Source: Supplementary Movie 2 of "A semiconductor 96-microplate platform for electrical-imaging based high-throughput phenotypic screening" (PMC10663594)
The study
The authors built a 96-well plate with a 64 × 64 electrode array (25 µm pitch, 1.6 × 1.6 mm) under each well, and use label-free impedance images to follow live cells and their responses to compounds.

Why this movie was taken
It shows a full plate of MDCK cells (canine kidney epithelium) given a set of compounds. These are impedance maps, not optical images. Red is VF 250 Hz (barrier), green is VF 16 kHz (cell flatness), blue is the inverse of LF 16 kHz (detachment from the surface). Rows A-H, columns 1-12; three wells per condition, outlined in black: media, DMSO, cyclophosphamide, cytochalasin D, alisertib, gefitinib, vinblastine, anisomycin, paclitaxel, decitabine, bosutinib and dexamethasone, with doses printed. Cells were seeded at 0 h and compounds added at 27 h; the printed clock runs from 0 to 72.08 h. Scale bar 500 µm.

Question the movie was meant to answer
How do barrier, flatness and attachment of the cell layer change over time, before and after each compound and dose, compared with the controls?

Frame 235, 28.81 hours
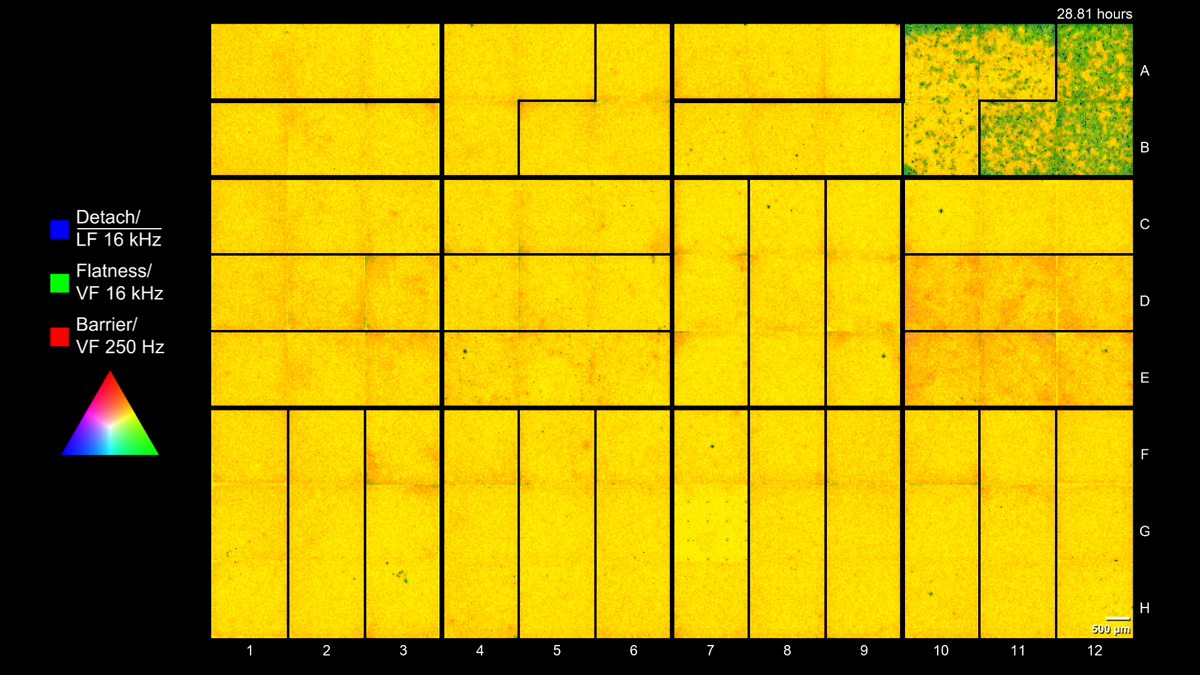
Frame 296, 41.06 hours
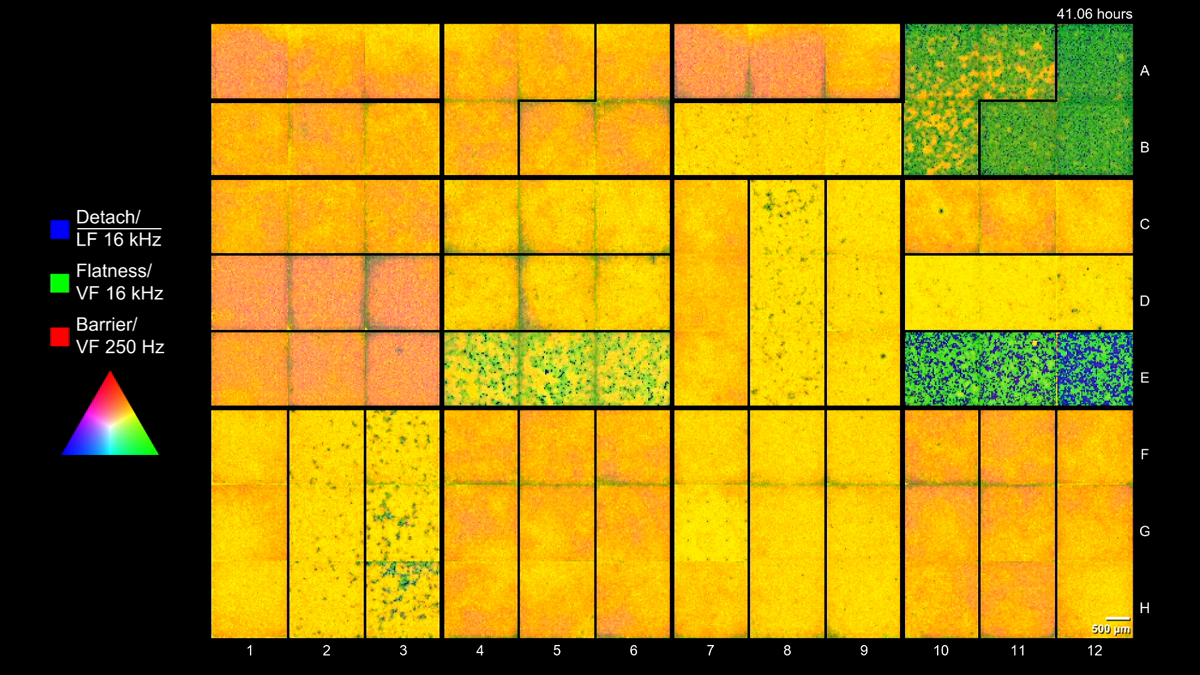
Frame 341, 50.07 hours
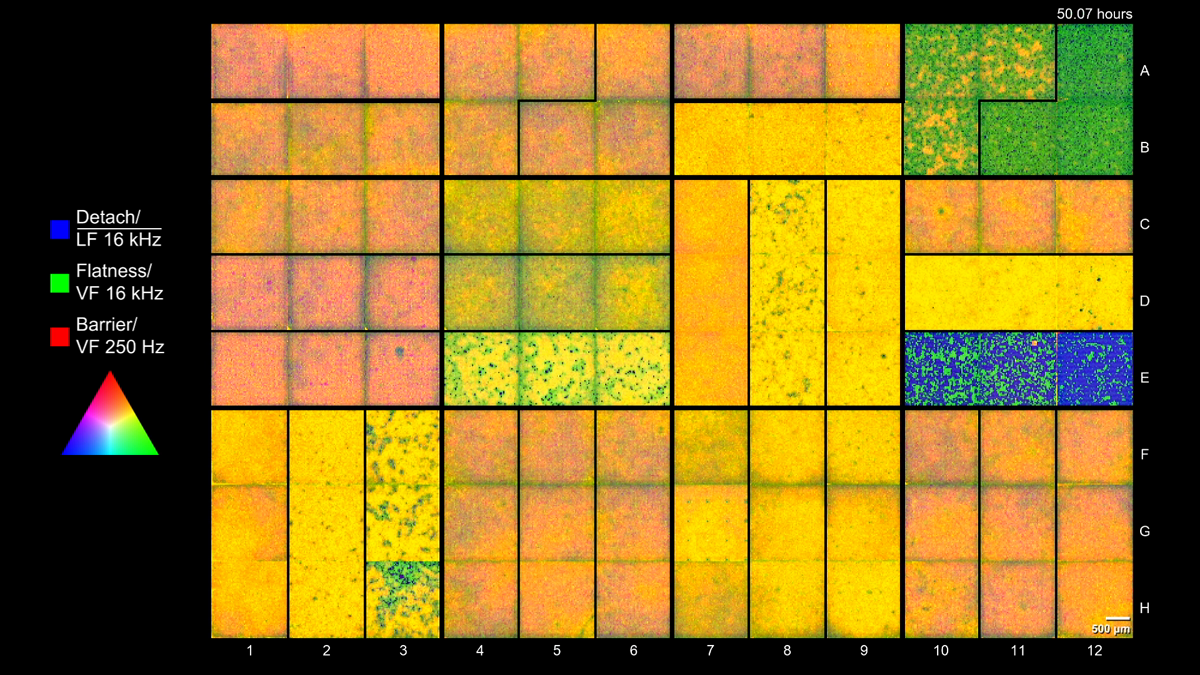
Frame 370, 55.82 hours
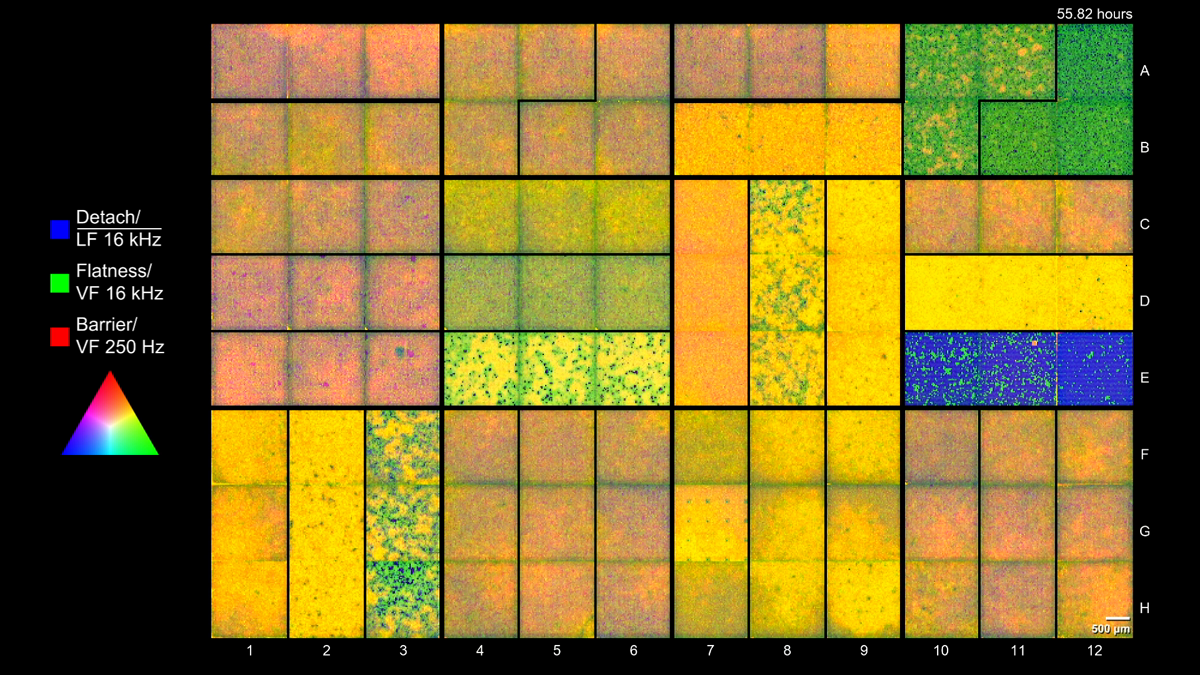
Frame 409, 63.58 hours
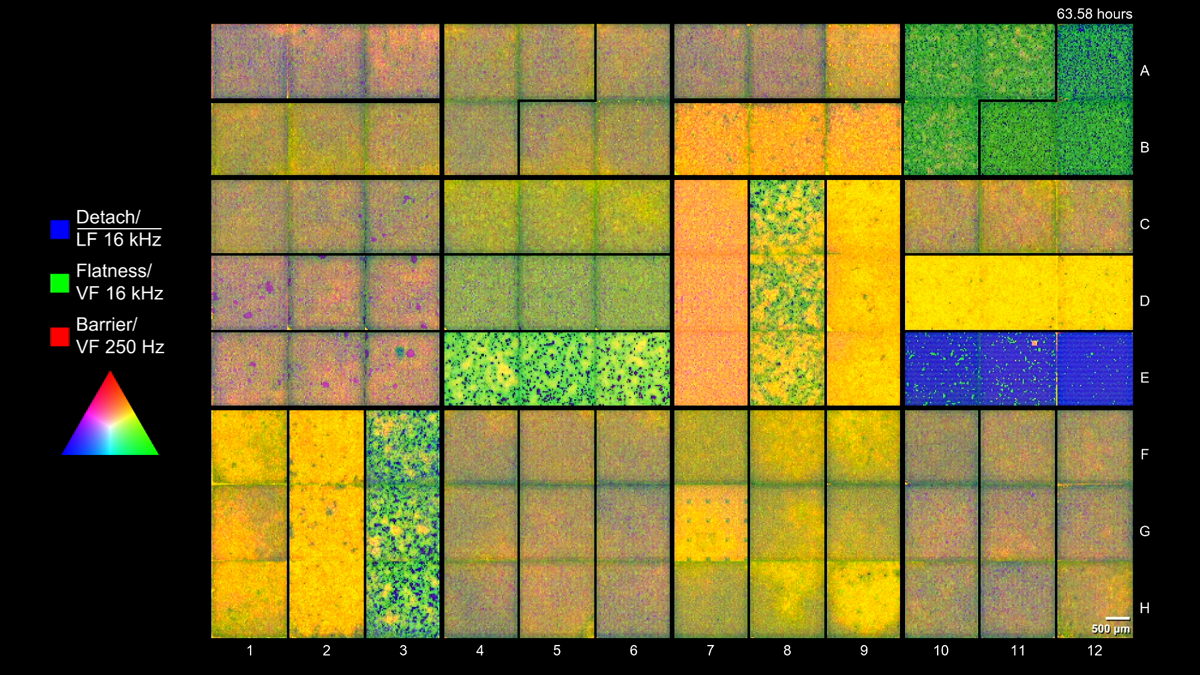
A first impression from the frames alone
A pinhole is surrounded by a halo of cells that keep their flatness, and both disappear at about the same time. Seen: from about 39.6 h, a ring several electrodes wide around the C10 hole stays flatter than the rest of the well as the sheet drifts. The hole is still visible near 50 h, but hole and halo are no longer distinct by 53.3 h. Inference: a free edge may relieve crowding and let nearby cells stay spread, or the leak may drain fluid that would otherwise lift the sheet. Either would make this small defect a natural test of what drives the drift. It is one clear example, and electrical spread around a hole could contribute.

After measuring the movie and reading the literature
One tiny hole sits in a flatter zone
In one well of kidney cells, the sheet within about 100–200 µm of a lasting tiny hole stayed flat and attached for many hours after the rest of the well had lifted, and this zone faded as the hole sealed; two other isolated defects showed no clear zone, so the cause is untested.

Tight MDCK sheets pump fluid downward, and on a solid chip they lift. Here lifting shows as falling flatness and attachment, which the authors call water-transport detachment. Well C10 holds one defect: debris at time zero, then a hole two or three electrodes wide that persists for over a day.

The halo is real in that well. From about 31 h the sheet around the hole stays flatter than the rest. The difference climbs from 4 grey levels at 28.7 h to 23 at 46.3 h, reaching 100-200 µm. None of 1,775 control positions in 71 other wells matches it from 39.6 to 52.6 h. Attachment is also kept, clearly only from about 46 h, and barrier can be judged only late because its channel is clipped.

The hole seals between about 51.5 and 53 h and the halo fades from +16 to +4.5 by 56.2 h. I first took this as strong evidence of cause. A stricter test weakened it: of 990 lagging patch-times in 47 other wells, 16% lost their lag as fast or faster without any chosen hole. The timing is right, but the speed is not special.

The count is also against a general rule. Of three clean interior defects in drifting MDCK wells, only C10 has a clear halo. H10 had a weak, brief one; E3, a low-barrier spot that opened after lifting, had none. These may be different kinds of defect, but I cannot show that. Across all wells with few defects the results are mixed.

Electrical spread is unlikely, since a similarly dark hole had almost no halo before the drift and leakage should lower the nearby signal; I did not run a field model. Low seeding is weakened by matching signals at 1-10 h, but late maturation around the debris remains possible.

Two Calu-3 wells in Movie 1 have flat rims around larger gaps, in 9 of 10 well-times tested; the rim was gone while the last small gap was still open. That supports an edge effect of some kind in another cell type.

What is seen is one zone, centred on one hole, with matching onset and end. Cause and mechanism are untested. Venting of pumped fluid fits known MDCK pumping, and free-edge relief fits about as well. Neither the source figures and passages I looked at nor the papers opened report such a zone. Made-to-order holes with a pump block would settle it.

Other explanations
1. Free edge relieves crowding, or edge cells spread and grip (about 0.3). For: flat rims at Calu-3 and Caco-2 gaps. Against: nothing decisive; E3 counts against it too.
2. Local patch history around the debris: low density or late maturation (about 0.2). For: in Movie 1 MDCK row 3 the zone yellow at 42-47 h lies near the last gaps, long after they closed (by eye); lagging patches without a chosen hole are common (47 wells), though none matched C10's contrast. Against: C10 zone and surroundings matched at 1-10 h.
3. Electrical spread, interpolation or compression (under 0.05). A similarly dark hole gave +4 at 28.7 h and +23 at 46.3 h; leakage should lower nearby VF, yet it is raised. No explicit field model was run.
4. Chance patchiness: C10's contrast is outside the null, but C10 was picked because it looked striking.
5. Drug alone: same-dose C11 reaches +10 and C12 is -10 to 0, at matched position, against +12 to +22 in C10; C11's patch is a partial warning.
6. Diffusible or electrical signal from the hole: untested.

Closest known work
Nearest opened: PMC9050750 (passages). Same: MDCK-II pump apical to basal, stall at about 100-250 Pa, form pressurised domes. Different: no natural hole with a local flat zone in the passages read. What is left as new is the spatial zone around one hole and its time course.
PMC6934680 (passages): micropipette pressure in MDCK domes; cells seal round the pipette without leak; causes of dome collapse stated unknown. No sustained hole.
PMC10690596 (opened): dome mechanics by AFM; no match for leak, hole, collapse, deflate or rupture.
PMC13404738 (not opened; abstract opening): gap closure compared with MDCK, relevant to the free-edge rival.
PMC10663594 is the source. Seven searches returned no such zone; the search covers titles and abstracts of open papers only.

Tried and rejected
- First crop was on row D by mistake; corrected in a check.
- Automated hole search: mostly edge seams, drug-damaged wells and late domes.
- H10: weak, transient (+7 at 36.6 h), then absent. E3: no halo.
- D6, H5: edge defects. H5 passes the null at most times but is a seam.
- All wells with 1-8 defects: C10 passes at 45-53 h; F6, G4, D4, C6, C11, H10 and others pass at some times, many do not, some have the opposite sign (F8 -24 at 50.7 h); many tests, no correction.
- Bosutinib wells, hole-flatness link: mixed.
- MCF-7 row 3 and MDCK row 2 gaps in Movie 1: no clear flat rim.
- My first draft read the fast fade after sealing as near-proof of causation; a check removed that.

